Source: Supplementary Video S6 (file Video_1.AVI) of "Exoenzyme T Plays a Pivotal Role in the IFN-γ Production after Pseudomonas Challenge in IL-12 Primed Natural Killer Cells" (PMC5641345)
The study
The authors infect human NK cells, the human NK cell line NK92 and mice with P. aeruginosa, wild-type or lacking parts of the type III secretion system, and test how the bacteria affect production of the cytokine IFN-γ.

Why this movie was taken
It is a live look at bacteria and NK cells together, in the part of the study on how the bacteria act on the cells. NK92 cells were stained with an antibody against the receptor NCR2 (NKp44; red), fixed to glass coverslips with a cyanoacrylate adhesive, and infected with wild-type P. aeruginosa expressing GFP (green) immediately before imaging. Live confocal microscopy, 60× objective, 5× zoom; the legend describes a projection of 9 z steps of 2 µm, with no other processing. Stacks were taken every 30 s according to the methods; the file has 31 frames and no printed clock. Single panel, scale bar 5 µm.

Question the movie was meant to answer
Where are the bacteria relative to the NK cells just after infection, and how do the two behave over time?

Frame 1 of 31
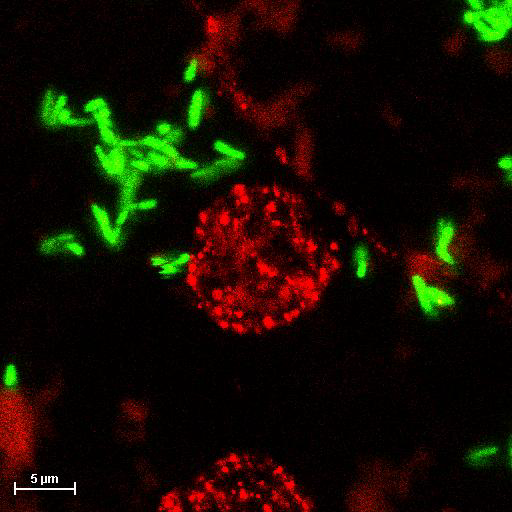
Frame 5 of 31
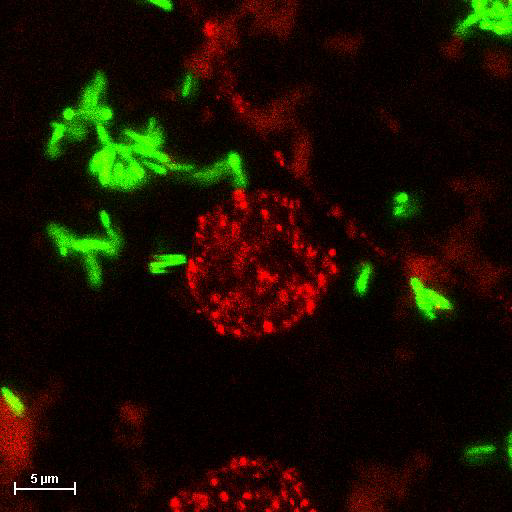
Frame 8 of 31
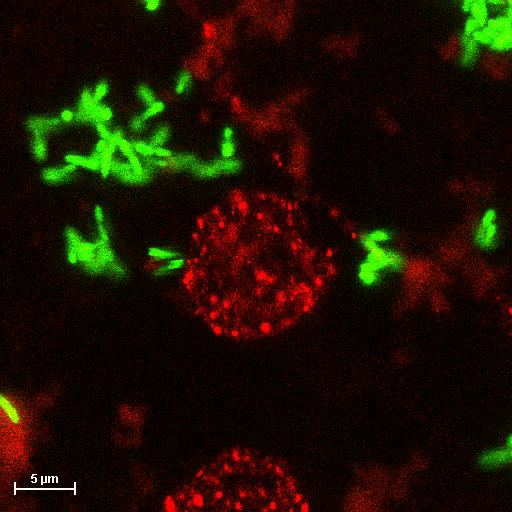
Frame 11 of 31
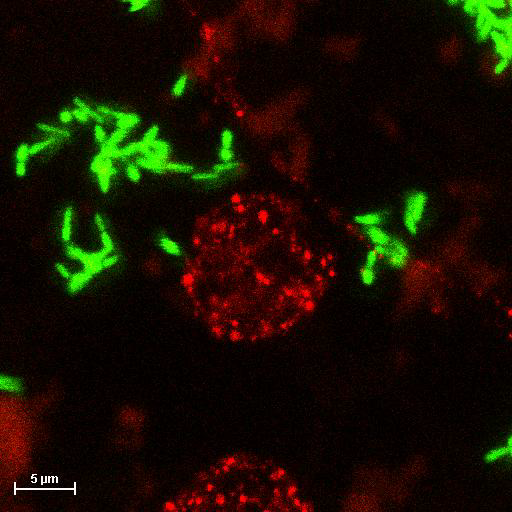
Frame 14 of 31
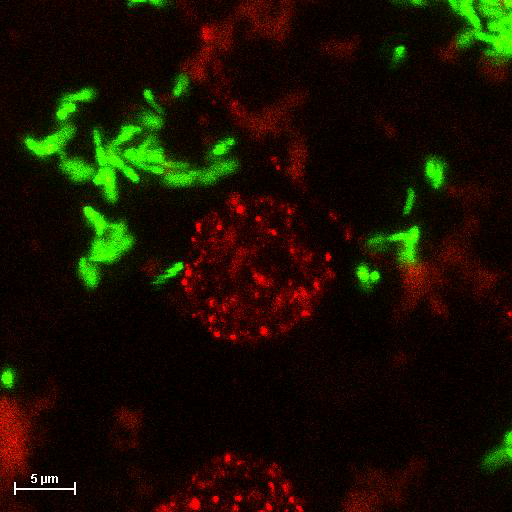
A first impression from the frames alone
Flank rod may be a tethered bacterium rotating around stained debris, not attached to the NK cell. Seen: the rod repeatedly appears as several outlines or arcs in one projection. In frames 3, 6, 12 and 25 these pieces lie above, beside and below the faint patch, almost encircling it, while in frames 7 and 8 they converge nearer the NK margin. Known: a rod tethered to a surface by its flagellum can rotate, and a slowly acquired z stack would record it at several angles. Inference: one rod may be sweeping about an anchor at or near the patch during the stack. This competes with the notes' preferred anchor on the NK margin and changes the reading of what seems the most persistent bacterium–NK contact.

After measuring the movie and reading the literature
Wobbling bacterium pivots beside immune cell, not debris
In the one movie available, a bacterium swings through a wide fan whose apex is at the edge of a natural killer cell, and the stained patch lies inside the swing and is not its pivot, but whether the cell itself holds the bacterium is untested.

The decisive tests for cause, separate z slices, fast imaging and motility mutants, cannot be run here, and there is no second movie. Everything below concerns one site beside one NK cell.

A green rod left of the central NK cell often appears as several outlines in one projection. The first reader proposed that it rotates about a faint red patch and is not held by the NK cell. The outlines are real; the patch as anchor is not supported.

If the patch were the anchor, the rod's axes should cross there. In frames 1-19 they cross on the NK side, about 3 µm away: 14 of 15 axes pass closer to an apex fitted without their own frame than to the patch, with median misses of 0.17 and 1.12 µm, and other segmentation settings gave 15/16, 12/13, 14/15 and 8/10. Simulated rods pivoting at the patch were correctly recovered at the patch. A pole reaches the NK side in 18 of 19 frames. The patch is stained material lying within the fan, fixed to the substrate.

Some measurements cut the other way. Without preselection the near pole is steadier than the far end only along the margin (0.65 against 1.12 µm), not across it (0.48 against 0.33 µm). Three detached pieces, in frames 3, 6 and 12, do not reach the apex. The visible pole itself shifts with angle, so the fixed point lies slightly beyond it. The gap to the red margin exceeded 0.4 µm in 7 of 18 components. One sweeping rod remains likeliest, since frames 4, 9, 11 and 14 show a single rod and its scan-line jaggedness exceeds that of still rods (1.30 against 0.96).

Whether the NK membrane holds the rod is open. In frames 1-19 cell and substrate drift together. Later the cell rocks and the patch does not; in five frames the tip and margin rank together, but frame 26 has a rod far off, the gap widens, no rod is at the margin in 7 of 12 late frames, and identity is lost. I give the membrane 55%, and glass or unstained material beside it 40%.

The paper reports only suggested contact and shows one still with this rod at the margin; none of its four figures shows microscopy. Spinning of P. aeruginosa tethered to coated slides is known (PMC6855561), as is single-bacterium contact with an NK line (PMC8903247). What remains new is one example of such wobbling at an NK cell's edge. Flagellar drive is inferred: 30 s sampling gives no speed or direction.

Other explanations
1. Tether on the stained patch. For: the patch lies within the arcs; 1 of 15 axes passes nearer to it. Against: 14 of 15 axes do not; simulated patch pivots are recovered at the patch. About 4%.
2. Pivot on glass, adhesive or unstained material just beside the NK cell. For: frames 1-19 drift as one, so they cannot separate it from membrane; the gap to the red margin exceeded 0.4 µm in 7 of 18 components; the rod was absent from the margin in 7 of 12 late frames. Against: the apex is at about the margin, and the tip and margin rank together in five late frames of uncertain identity. About 40%.
3. Two or more rods at the site, or successive visitors. For: two full-length bright arms in frames 8 and 13; detached pieces in 3, 6 and 12; frame 31 plainly two rods. Against: a single rod in 4, 9, 11 and 14; motion marks. About 20% in frames 1-19; likely after frame 20.
4. Passive wobble by Brownian motion or flow. For: 30 s sampling gives no direction or speed. Against: 78° sweep with motion within a scan, while a strand rod nearby stays still. About 40% as driver.
5. Frame duplication or averaging artefact. Against: static rods and NK puncta are single and sharp in the same frames. About 2%.

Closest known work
Nearest: PMC6855561 (opened, passages). P. aeruginosa tethered by the polar flagellum to antibody-coated slides; over 80% of wild type were not rotating after 5 min, and most spinners then stopped and lay flat. Same: one end held, body moving. Differs: artificial surface, strain PAK, no host cell.
PMC8903247 (opened, passages): live imaging of GFP PAO1 with the YT NK line; one-to-one contact, membrane damage in 5-15 min. Same: single-bacterium contact with an NK line. Differs: no pole or pivot in the passages read.
PMC3320588 (opened, passages): pili bind N-glycans and flagella bind heparan sulfate on epithelium. Differs: bulk binding, no pivoting in the passages read.
PMC2726936 (opened, passages): P. aeruginosa inside NK92 at 8 h. Differs: late uptake.
PMC7660914 (abstract only): E. coli and Salmonella flagella bind host membranes.
Left as new: one rod wobbling about an apex at an NK cell's edge, n=1.

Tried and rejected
A check failed and was redone. The a check drift search was capped at 12 px and was widened in a check. Whole-cell mask margins were unreliable where rods touched the cell; only the upper-left edge was used for rocking, as the middle and right edges were noisy. The filtered pole SD of a check is withdrawn as evidence because of preselection and replaced by the unfiltered and held-out test of a check. The frame 20-31 correlation (r=0.95, slope about 2) is not relied on: in several frames the tip is the left cluster, and rigid following would give slope 1. Intensity-based rod counting was not used because of saturation. Literature searches gave no bacterium pivoting on an NK cell.

